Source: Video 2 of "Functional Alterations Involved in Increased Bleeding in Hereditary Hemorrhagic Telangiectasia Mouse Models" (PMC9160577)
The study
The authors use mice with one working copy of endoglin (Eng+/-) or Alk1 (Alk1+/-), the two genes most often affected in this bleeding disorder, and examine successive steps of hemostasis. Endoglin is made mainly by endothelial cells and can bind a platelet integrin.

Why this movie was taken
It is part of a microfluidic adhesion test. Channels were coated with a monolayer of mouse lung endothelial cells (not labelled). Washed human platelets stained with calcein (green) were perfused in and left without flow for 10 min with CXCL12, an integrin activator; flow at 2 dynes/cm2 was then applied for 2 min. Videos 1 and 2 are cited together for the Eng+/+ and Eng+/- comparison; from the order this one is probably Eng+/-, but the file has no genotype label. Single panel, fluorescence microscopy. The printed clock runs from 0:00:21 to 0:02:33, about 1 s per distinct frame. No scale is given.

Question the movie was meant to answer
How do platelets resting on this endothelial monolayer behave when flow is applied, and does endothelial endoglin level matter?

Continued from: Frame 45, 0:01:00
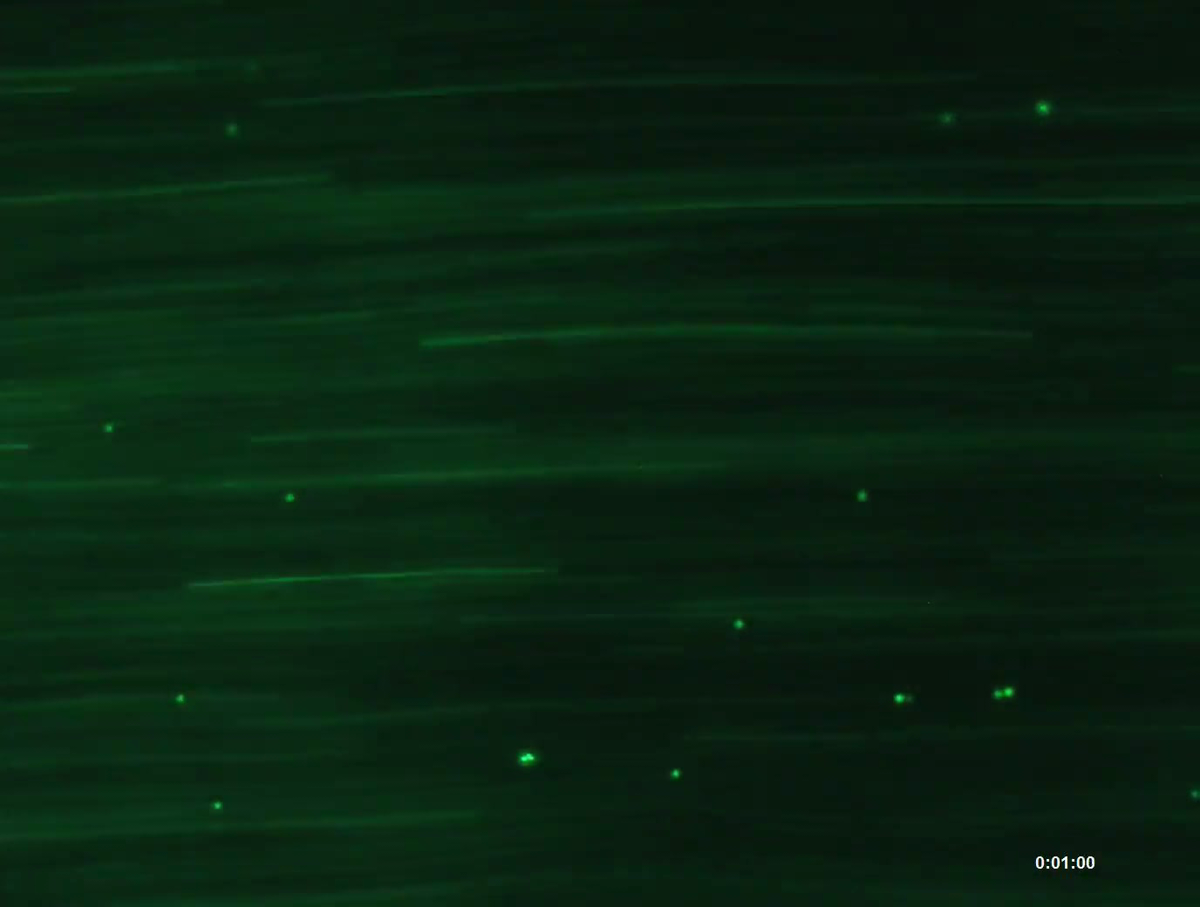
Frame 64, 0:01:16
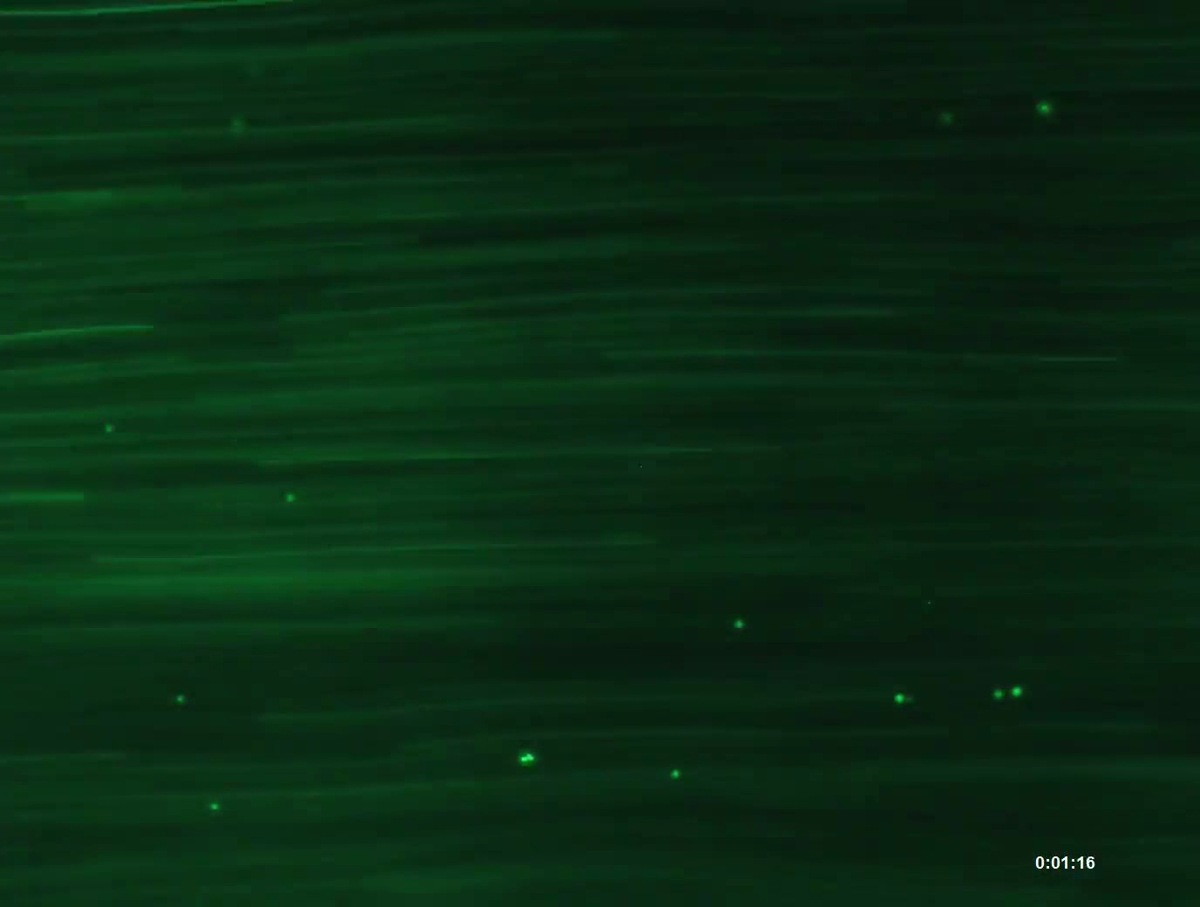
The endothelium still holds most of its residents, but individual contacts yield in two ways. One isolated platelet lets go in steps. At 0:01:02 its site is empty and an equally compact spot lies about seven widths downstream; at 0:01:03 a short smear lies a further five or six widths along the same line, and by 0:01:04 it is gone. It thus moves far more slowly than the stream, which fits rolling or repeated catching on new bonds before washout. A replacement by a slow passer is possible but less likely. Another resident, which had been inching toward the edge of view, is missing by the end and may have detached or simply moved out.

The close pair separates. Its downstream member advances about one width in small jumps, the largest near 0:01:14, while the upstream one stays fixed. They are therefore not a rigid unit; the mover is probably exchanging bonds with the endothelium, or its membrane tether yields in steps. A dim resident elsewhere creeps obliquely.

Platelets keep streaming past, yet no new resident appears. The dim downstream neighbour noted earlier persists, so it is attached. Residents keep fading, fastest where the stream glows brightest, so bleaching or calcein loss is now substantial.

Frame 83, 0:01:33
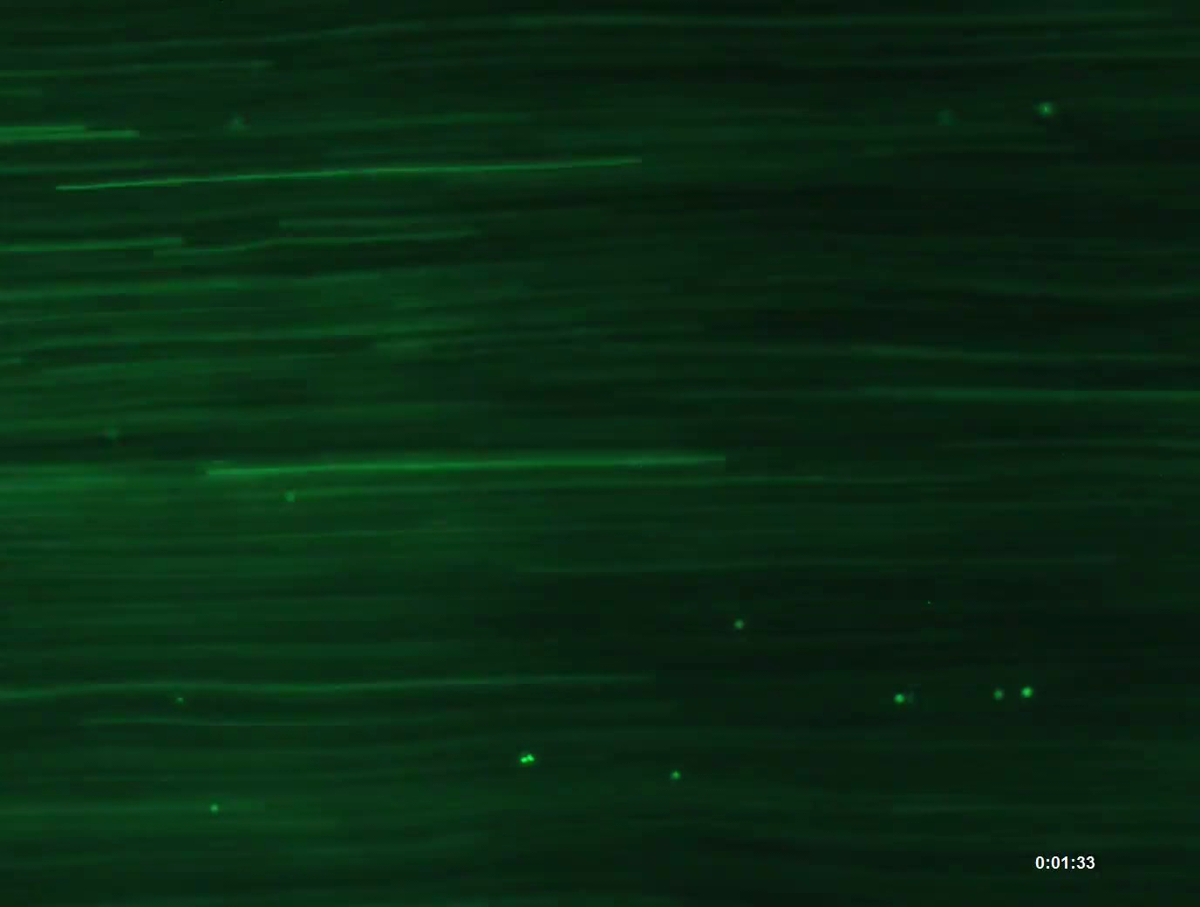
The endothelium loses none of its recognisable residents over these 17 seconds and gains none, so the weaker contacts have probably been weeded out already and what remains can bear this shear. Platelets still stream past, and one resident is crossed twice, at 0:01:24 and 0:01:30, by streaks running to both sides of it. It stays put and catches neither passer, which suggests that meeting a held platelet is not enough for capture.

The close pair keeps separating: its downstream member barely moves until about 0:01:20, then creeps a little more than a width along the flow, faster toward the end, while its partner stays fixed. This smooth creep differs from its earlier jumps, so a lengthening membrane tether becomes as plausible as bonds breaking and re-forming.

One resident fades to a blurred smudge and shifts slightly across the flow. It may be lifting from the endothelium or losing calcein. Others dim too. The captured cluster looks unchanged only because it is so bright that it is near the camera's ceiling, so its steadiness does not argue against bleaching.

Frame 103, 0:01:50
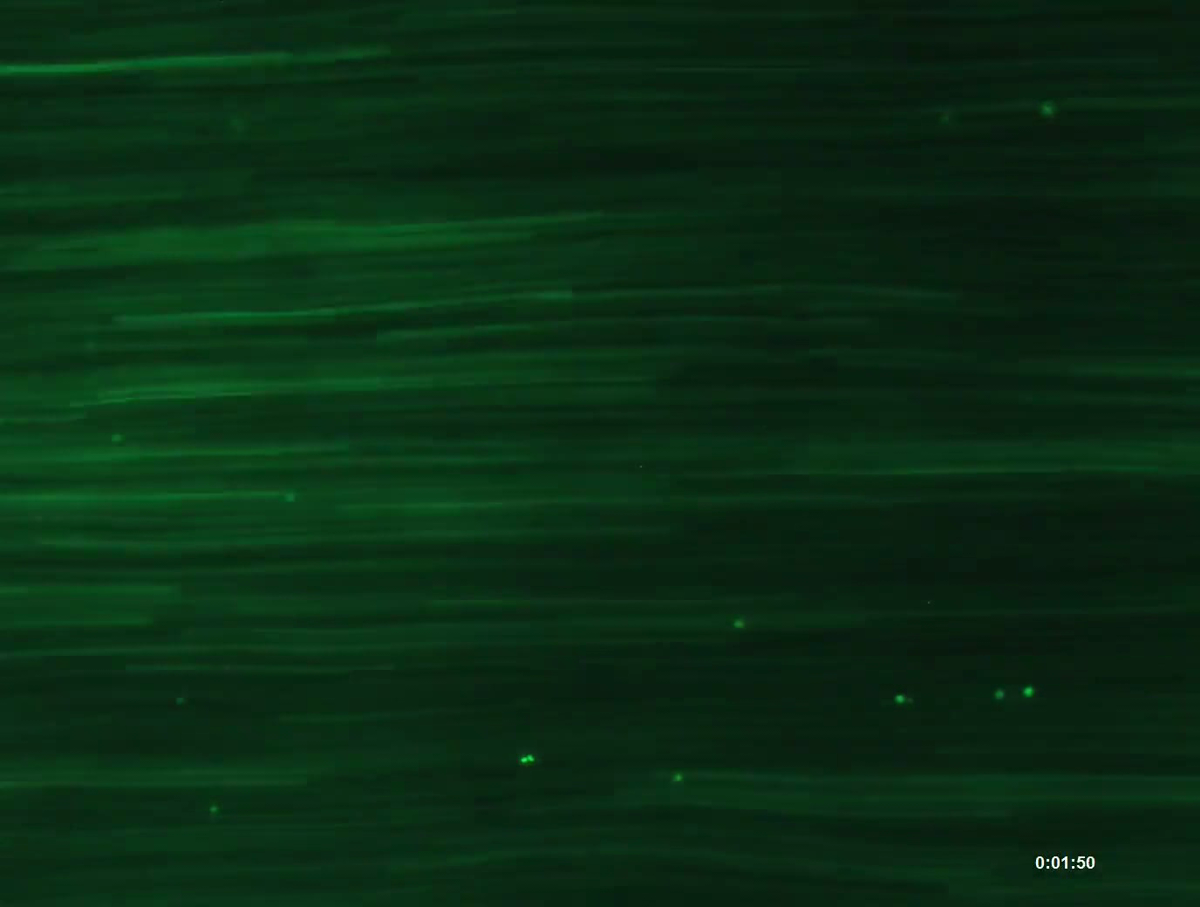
The endothelium keeps every recognisable resident for another 17 seconds and gains no confirmed newcomer, although platelets keep streaming past. With no clear loss since 0:01:33, the survivors' bonds seem able to balance this shear, perhaps because several integrins share the load.

Movement along the flow has almost stopped. In the separating pair, the downstream member advances by only a small fraction of its width, so its bonds have probably re-formed more securely or its tether has reached its limit.

The resident that was a blurred smudge at 0:01:33 is compact again by 0:01:35 and persists, so brief blur or an overlapping passer explains it better than loss of the platelet. It does, however, creep obliquely by more than half its width, so its attachment is not fixed. Several residents fade further, and the captured cluster now begins to dim as well.

At 0:01:50 one streak ends exactly at a resident that has not brightened; this may be a platelet meeting it or chance alignment, so it is not yet a capture.

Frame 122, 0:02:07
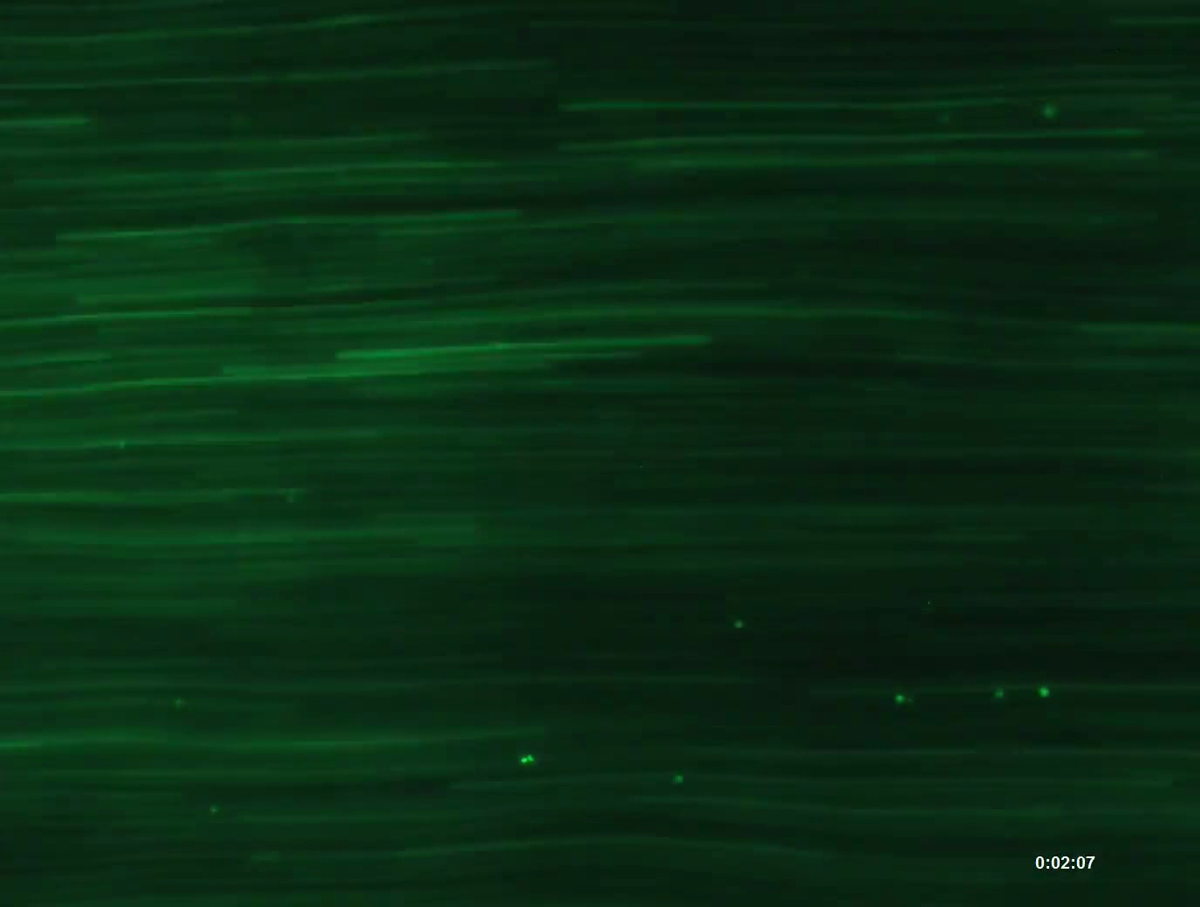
The endothelium keeps all its clear residents and gains none, but one contact shows that holding is still a dynamic balance. In the separating pair, the downstream platelet sits still until about 0:01:56, jumps nearly two widths along the flow within about two seconds, then holds its new place through 0:02:07. Its partner does not move. I suggested at 0:01:50 that its bonds had become more secure or its tether had reached its limit, but that stop was only a pause. So abrupt a slip and arrest favours bonds breaking and re-forming, although a tether yielding suddenly remains possible.

The dim resident that was once a smudge keeps creeping obliquely and has now travelled about two widths since 0:01:30, too far for a simple pivot. Several others have also moved slightly to the same side across the flow, while some residents have not. Drag along the stream would not produce this; endothelial cells shifting beneath them might.

The resident met by a streak at 0:01:50 stands alone afterward without brightening, so that encounter gave no capture. Platelets still stream past, so poor recruitment is not for lack of supply. Residents dim further.

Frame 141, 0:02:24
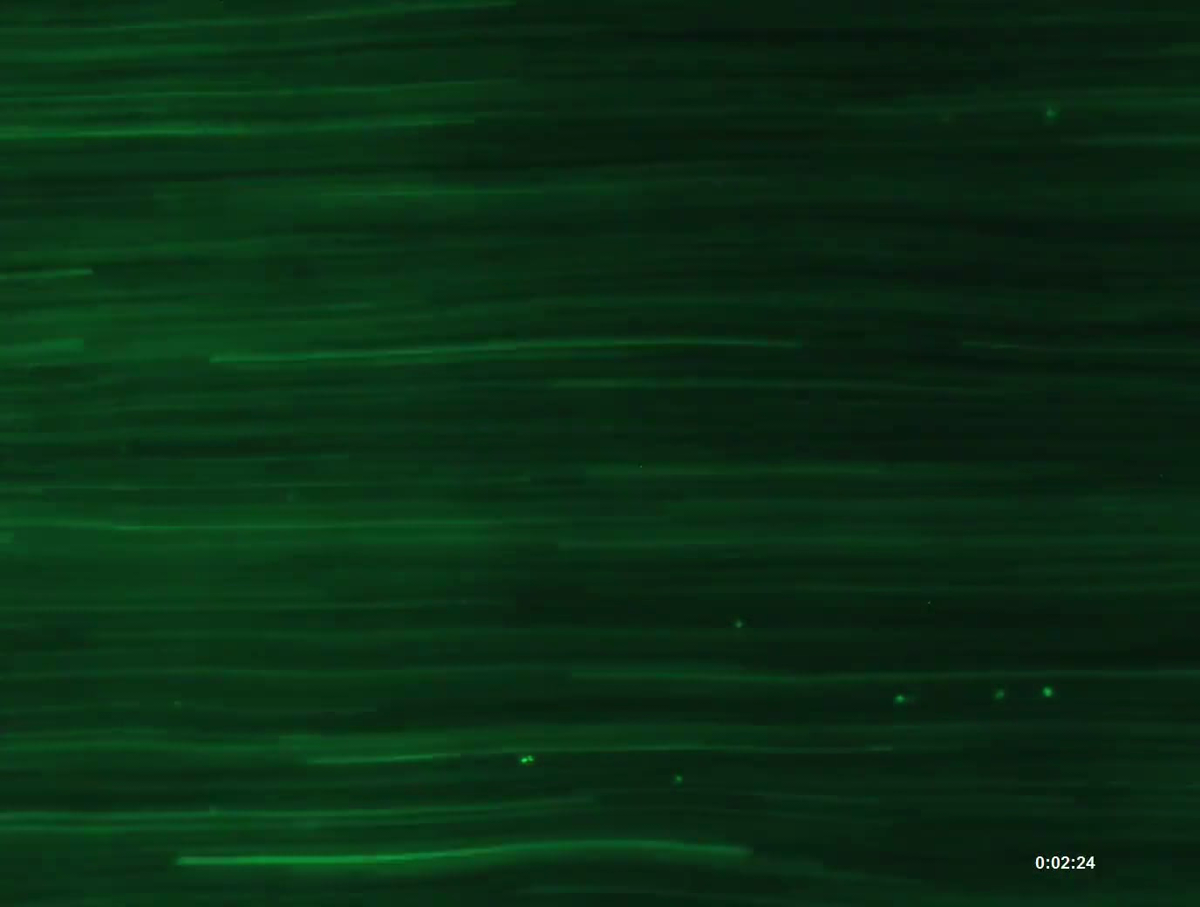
The endothelium keeps all its recognisable residents for another 17 seconds and gains none, so the balance between drag and the remaining bonds is close to steady at this shear. In the separating pair, the downstream platelet sits still until about 0:02:18, then slips by less than half its width by 0:02:24 while its partner stays put. This is smaller than its last slip, but earlier pauses ended too, so it does not show firmer bonding.

At 0:02:12 a streak begins exactly at a faint resident. A similar faint dot is there before and after, so a passer aligned with it, or one briefly held and released, is likelier than loss of the resident.

An unusually bright platelet or small aggregate streams by at 0:02:21 without leaving a new resident. The residents that fade most lie where the passing stream looks brightest, so local bleaching under stronger illumination may contribute, alongside calcein loss.

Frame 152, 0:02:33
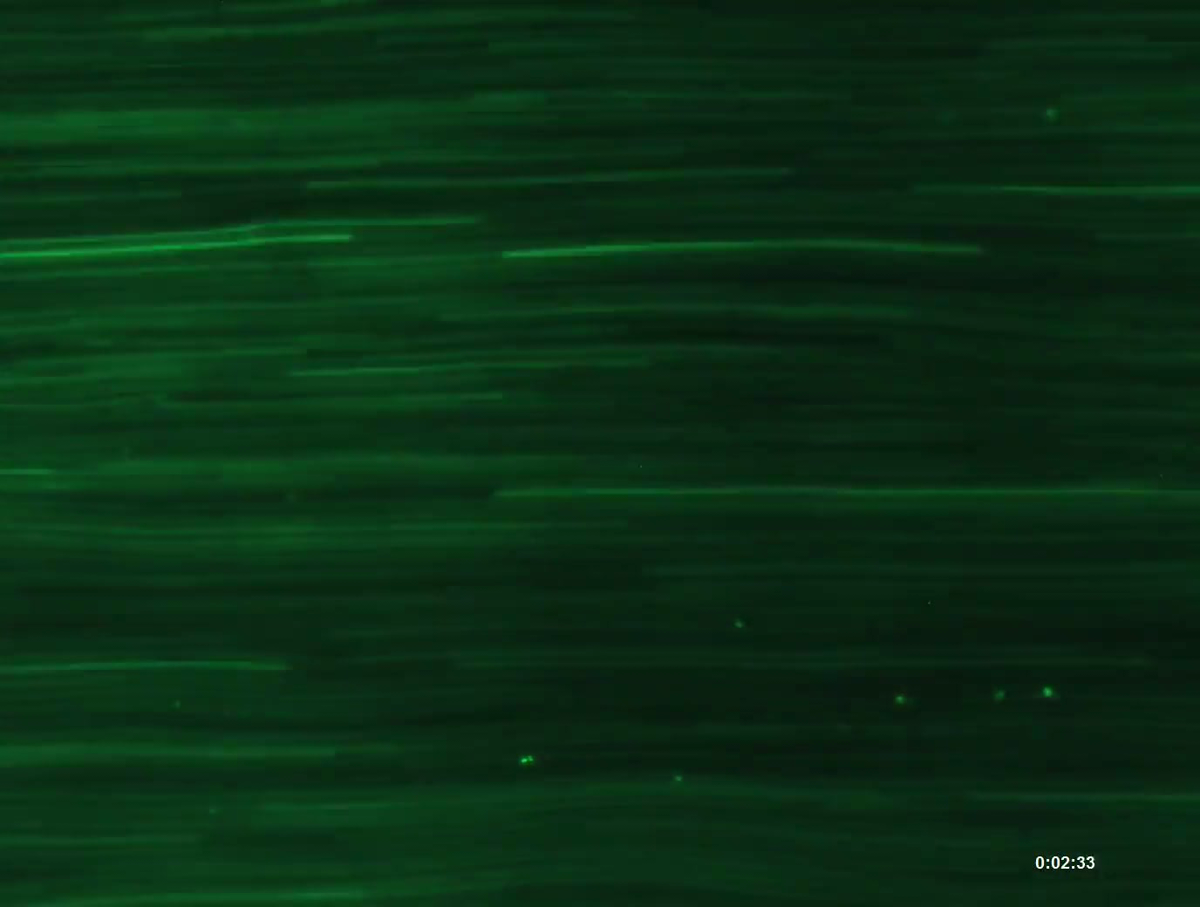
The endothelium ends the test with the same small resident set: all the clearly recognisable platelets keep their sites over these last nine seconds, and none joins them. The downstream member of the separating pair also stays put, which is another pause but too short to show firmer bonding. At 0:02:30 a passing streak runs across the captured cluster and out both sides, and the cluster afterward looks unchanged, so even this bright, well-anchored group does not catch the passer. One very faint dot is hard to make out at the end, but haze could hide it.

Over the whole run, shear removed nearly all of the roughly 3,000 settled platelets within seconds, then about half of the roughly twenty early residents, mostly in the first minute. CXCL12 therefore probably gave only about one platelet in a few hundred enough integrin bonds to stay. Whether lower endothelial endoglin explains this needs counts from matched Eng+/+ channels; this movie alone cannot say.

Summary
The endothelium holds a settled platelet only if enough bonds form to resist drag. CXCL12 should raise platelet integrin affinity: on human aortic endothelium it increases platelet adhesion, and blocking CXCR4 or RGD binding prevents this [PMC5843676]. Calcein does not report activation. At 0:00:21 about 3,000 platelets cover the unlabelled monolayer. At 0:00:23 a slight backwash shifts nearly all of them, so most are only resting, while at least two lasting residents do not budge. By 0:00:24 flow draws nearly all into streaks. A sparse set of compact residents, about twenty by 0:00:30, stands out as flow keeps building. A surge of platelets, probably swept from upstream, passes between 0:00:31 and 0:00:34, and a few residents are lost around its crest. Further residents detach one or two at a time, mostly before about 0:01:16, often slipping first. After that the survivors mostly hold, and one platelet moves downstream in pauses, slow creep and jumps. At 0:02:33 about seven clear residents and a few faint ones remain. Platelets still stream past, but no lasting new arrest was seen after about 0:00:31.

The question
The movie answers the question partly. It clearly shows how the platelets behave: most leave within seconds (0:00:21 against 0:00:28), a sparse set resists (0:00:33), and fewer remain later (0:01:16, 0:02:33). Firm adhesion to this monolayer is therefore rare, although stuck fragments could account for some of the smallest spots. The movie does not show whether endoglin matters. Its Eng+/- identity is inferred from video order, and integrins and endoglin are not visible. Video 1, probably Eng+/+, looks similar: a dense layer is swept away, a surge passes, and a sparse set stays. It starts from slightly fewer settled platelets (about 2,700) and ends with somewhat more residents (about 15 against 9 by the same count). The direction fits a role for endoglin, but one unlabelled channel each proves nothing. In earlier work, silencing endothelial endoglin cut flow-resistant platelets by about 70% [PMC5843676]. Matched replicate counts, normalised to settled platelets, are needed.

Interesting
First, new residents appear only while flow is building. A bright spot that later resolves into a tight cluster and the downstream member of the separating pair appear at 0:00:29 and stay to the end. A small one appears at 0:00:31 and stays until 0:00:44. Capture may be possible only while platelets are slow. I am sure they appeared; capture from the stream is clearest for the cluster, which sits first at the end of a streak. Stepped shear with faster imaging and an αIIbβ3 blocker would test this.

Second, contacts slip before they fail. Several residents are displaced in the second or so before they vanish, and one covers about a dozen widths in two seconds on its way out. The pair's downstream member moves about five widths from its fixed partner yet stays. The movement is clear; bond turnover or a yielding membrane tether is a guess. Membrane dye at high magnification, with integrin or GPIb blockade, could separate them.

Third, several residents drift slowly to the same side across the flow while others stay fixed. Movement of the endothelial cells beneath is a guess that a labelled monolayer would test. Residents also all fade, by half to nine tenths, fastest where the field is brightest. Uneven bleaching is therefore the likeliest cause, and calcein leakage from damaged or procoagulant platelets has only low support. Intermittent illumination and annexin V staining would distinguish these.

